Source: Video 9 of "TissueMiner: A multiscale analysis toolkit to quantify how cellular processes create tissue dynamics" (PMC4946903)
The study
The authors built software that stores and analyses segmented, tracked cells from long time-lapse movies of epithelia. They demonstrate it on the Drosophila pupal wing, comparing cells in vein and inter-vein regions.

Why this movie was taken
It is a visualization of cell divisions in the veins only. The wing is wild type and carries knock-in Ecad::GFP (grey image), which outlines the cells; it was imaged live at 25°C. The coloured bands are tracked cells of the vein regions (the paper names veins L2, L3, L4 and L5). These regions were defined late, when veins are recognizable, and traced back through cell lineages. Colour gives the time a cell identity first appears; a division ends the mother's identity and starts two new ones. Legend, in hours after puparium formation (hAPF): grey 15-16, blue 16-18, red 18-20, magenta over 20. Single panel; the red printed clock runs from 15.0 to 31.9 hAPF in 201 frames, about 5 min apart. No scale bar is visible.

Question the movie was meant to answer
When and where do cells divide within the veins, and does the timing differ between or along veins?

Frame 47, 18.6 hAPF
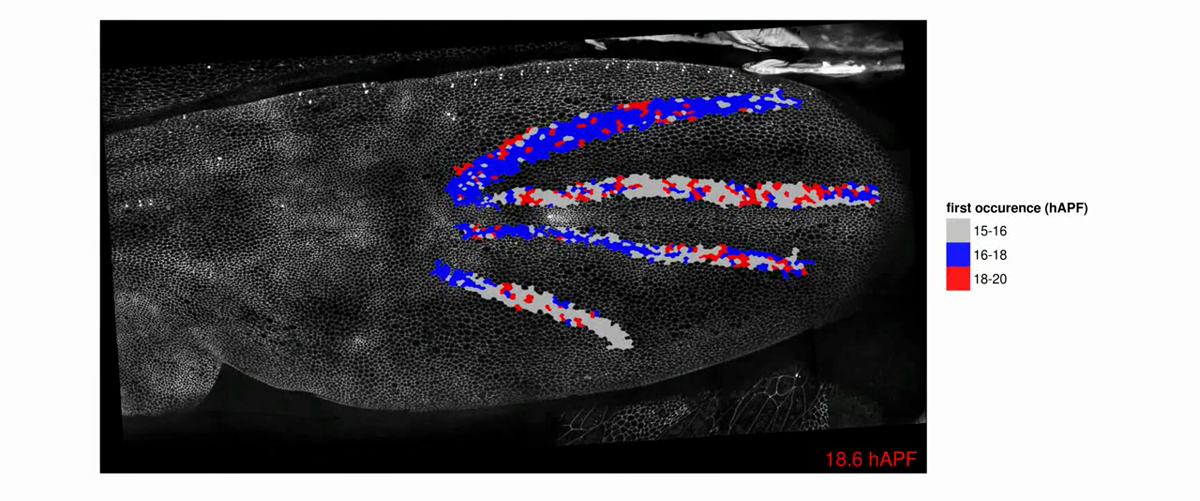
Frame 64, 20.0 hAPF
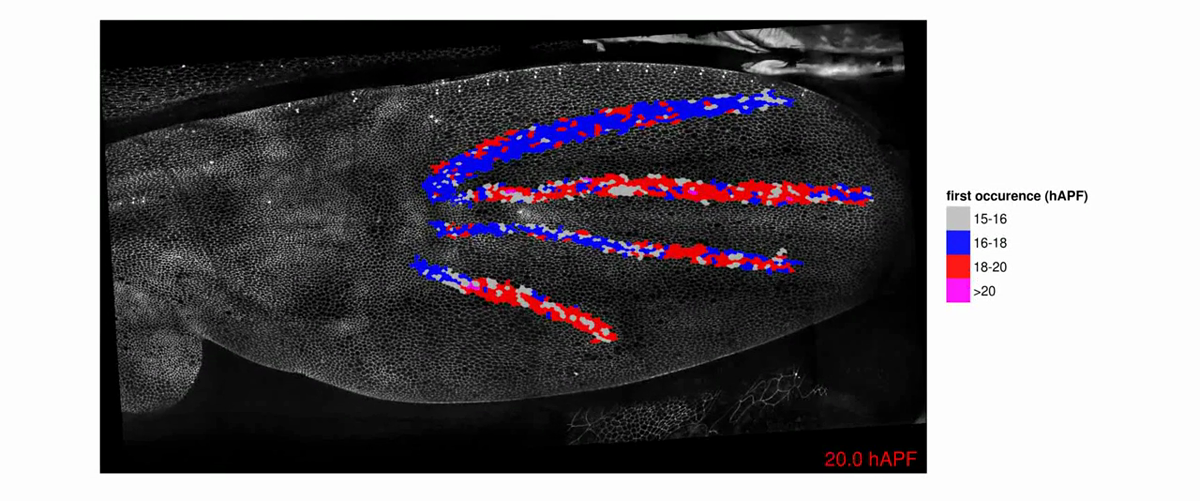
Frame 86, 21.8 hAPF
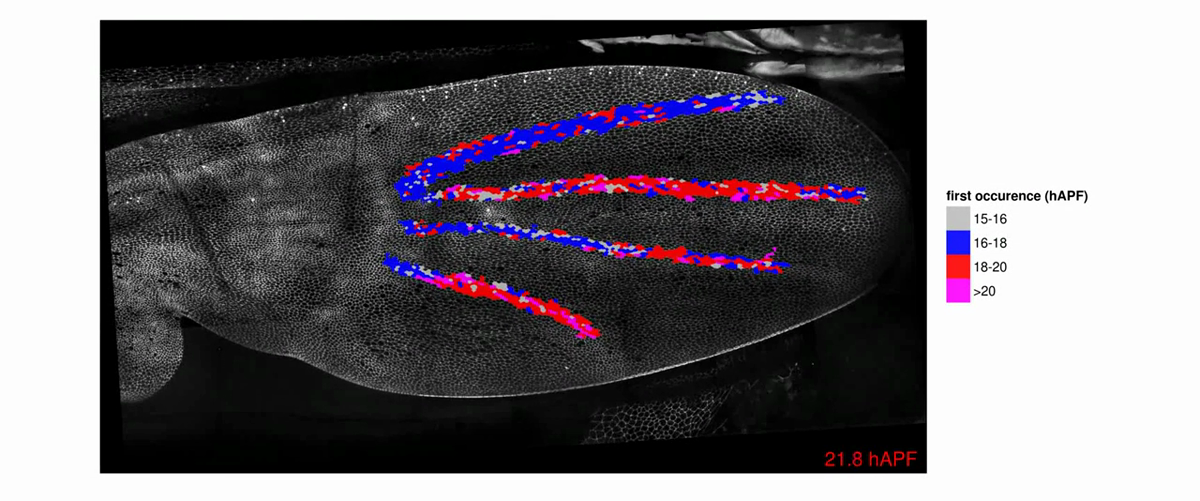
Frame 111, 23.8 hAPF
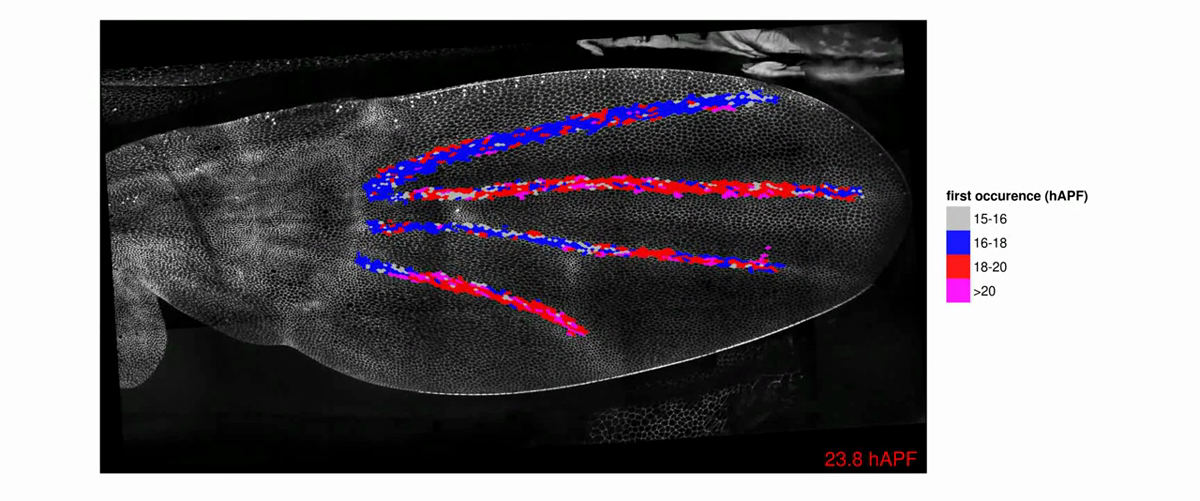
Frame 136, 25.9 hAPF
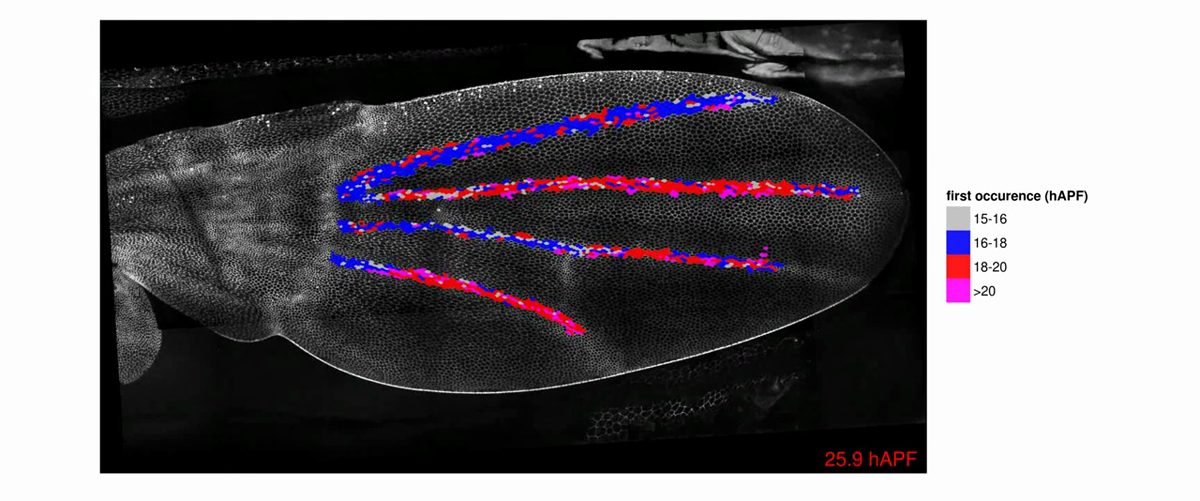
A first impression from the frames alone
Late-dividing cells seem to line up in a transverse mid-blade zone that crosses vein identities. Seen: daughters born at 18-20 hAPF form a nearly solid block in L4 that begins close to where the posterior crossvein later stands out. They also dominate middle L3 and distal L5. Mostly early L2 carries a conspicuous 18-20 patch at a similar proximodistal level. Daughters born at 16-18 hAPF are commoner at the proximal ends of all bands and recur in distal L3 and L4. Inference: timing may combine a vein-specific schedule with a proximodistal coordinate (ends early, middle late). This would be a different pattern from either a hinge-to-tip wave or purely vein-local control. The zone could reflect a morphogen or tension minimum, or a pre-crossvein domain delaying G2 exit. L3 is late over much more of its length, so the alignment is imperfect.

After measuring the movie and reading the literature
Late wing divisions mainly follow vein domains
In one fly wing the late-dividing vein patches are real and mostly follow the vein-by-vein timing that the authors already reported; a weaker tendency for cells to divide later farther out along the wing may be shared by several veins, but a single band across the wing was not shown.

All cell-level evidence comes from one wing, so replication could not be tested. The late-born patches are real; strict alignment into one crosswise zone is not shown, though a weak shared outward delay remains possible.

At the end of Video 9 the late share of vein area is 0.16 in L2, 0.70 in L3, 0.38 in L4 and 0.73 in L5. L4 switches near the posterior crossvein, from 0.16 late on the proximal side to 0.63 distally, and is nearly all late 65-95 pixels beyond it. L5 is already 0.89 late on the proximal side, where L4 is early. Tracing veins back to 15 hAPF does not bring these stretches together: strongly late L5 lies at x=431-557, strongly late L4 at 638-655.

The reader asked for inter-vein cells. Video 8 gives them in the same wing and agrees with Video 9. At 18 hAPF undivided cells form lengthwise patches, correlated along the wing at 30 pixels (0.25) but not across it (-0.11); sector explains about half of the variation and position 0.09. Positive controls limit what this excludes. A band adding 0.3 to every sector would be found in 96% of trials, one adding 0.2 in only 42%.

Several results favour the reader. The late share rises across the crossvein in 4 of 4 veins, although L5 is followed only briefly beyond it. A joint band in L2-L4 is borderline (p=0.057). Position has no significant effect over seven sectors (p=0.32), but it does when the anterior-most is dropped (p=0.017), a choice made after seeing the data. Five of seven sectors peak at similar levels (all). Timing combining a vein schedule with a modest proximodistal component is therefore not excluded; I give it about 0.3. A single zone overriding vein identity I give 0.07. The L2 patch test was uninformative.

The main pattern is in the source paper. Its text says ventrally protruding L2 and proximal L4 divide earlier than dorsally protruding L3, distal L4 and L5. Figure 3B, averaged over three wings, plots early L2 and L4, late L3 and L5, and early proximal but late distal inter-vein between L4 and L5. The striking L4 block is the reported change within that vein. What causes the timing was not tested here. Figures 1, 2, 4 and 5 add no along-vein timing.

Other papers I opened gave no competing map in the passages read. Older labelling studies cited by the source were not read and might already show the outward trend.

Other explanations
1. Domain timing plus a weaker proximodistal component, the mild form of the first reader's idea. For: 4 of 4 veins rise across the PCV; p=0.057 for the L2-L4 band; p=0.017 for six sectors, post hoc; 5 of 7 sectors peak within 60 px. Against: no effect over all seven sectors (p=0.32); L5 is late and L4 early at the same level. About 0.3.
2. One transverse mid-blade zone setting late division across vein identities. For: as above. Against: L4 and L5 late stretches do not coincide even at 15 hAPF; the sector anterior to L2 is late proximally (peak x=425) and early distally; a shared band of 0.3 would have been detected in 96% of trials. About 0.07.
3. Pre-crossvein domain. For: L4 switches close to the PCV; Fig 3B shows inter-vein L4-L5 early proximally and late distally. Against: L4's peak is 65-95 px distal to the PCV and L5 is late proximal to it. No crossvein mutant tested. About 0.1.
4. Hinge-to-tip wave. For: the proximal region is largely divided by 18 h and 4 of 4 veins rise outward across the PCV. Against: L2 is nearly uniform, and the L3 tip is earlier than mid L3. It may supply the component in 1. About 0.1 alone.
5. Colour-bin or repeat-division artefact. Mostly excluded: generation 0 under 0.76 of grey and 0.05 of coloured area, best at zero offset; red 88% generation 1. About 0.03.

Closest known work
Nearest: PMC4946903 (source, opened): same wing, same movie, same vein order and the same proximal-distal split of L4. Left as new: only a possible weak outward delay shared by veins, borderline in one wing.
PMC4574473 (opened, passages): three tracked wild-type wings, blade-wide division rates; passages seen give no vein timing.
PMC5155522 (opened, passages): G2 arrest then a roughly synchronous final cycle at 12-24 h APF; passages seen give no along-vein map.
PMC7617321 (opened, passages): division orientation at 16-18 hAPF, not timing.
PMC8942417 (crossvein review): search opening only.
Schubiger & Palka 1987, Garcia-Bellido 1994 and Milan 1996, cited by the source for division timing, were not opened; they could already contain the outward trend.

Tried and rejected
Strict alignment of late patches: rejected for L4 against L5 by windows, correlation and back-tracking. Strong band across all seven sectors: disfavoured, with a positive control. Weak band: not rejected. My first L2 patch test was invalid (null fractions above 1); its replacement is uninformative. The L2-L4 joint band test is underpowered (detects 0.3 in 31% and 0.5 in 64% of trials). Circular-shift nulls use few bins. Second divisions as the cause of late red: rejected. Half-times used a rigidly shifted template and are approximate. No single-cell counts were made.

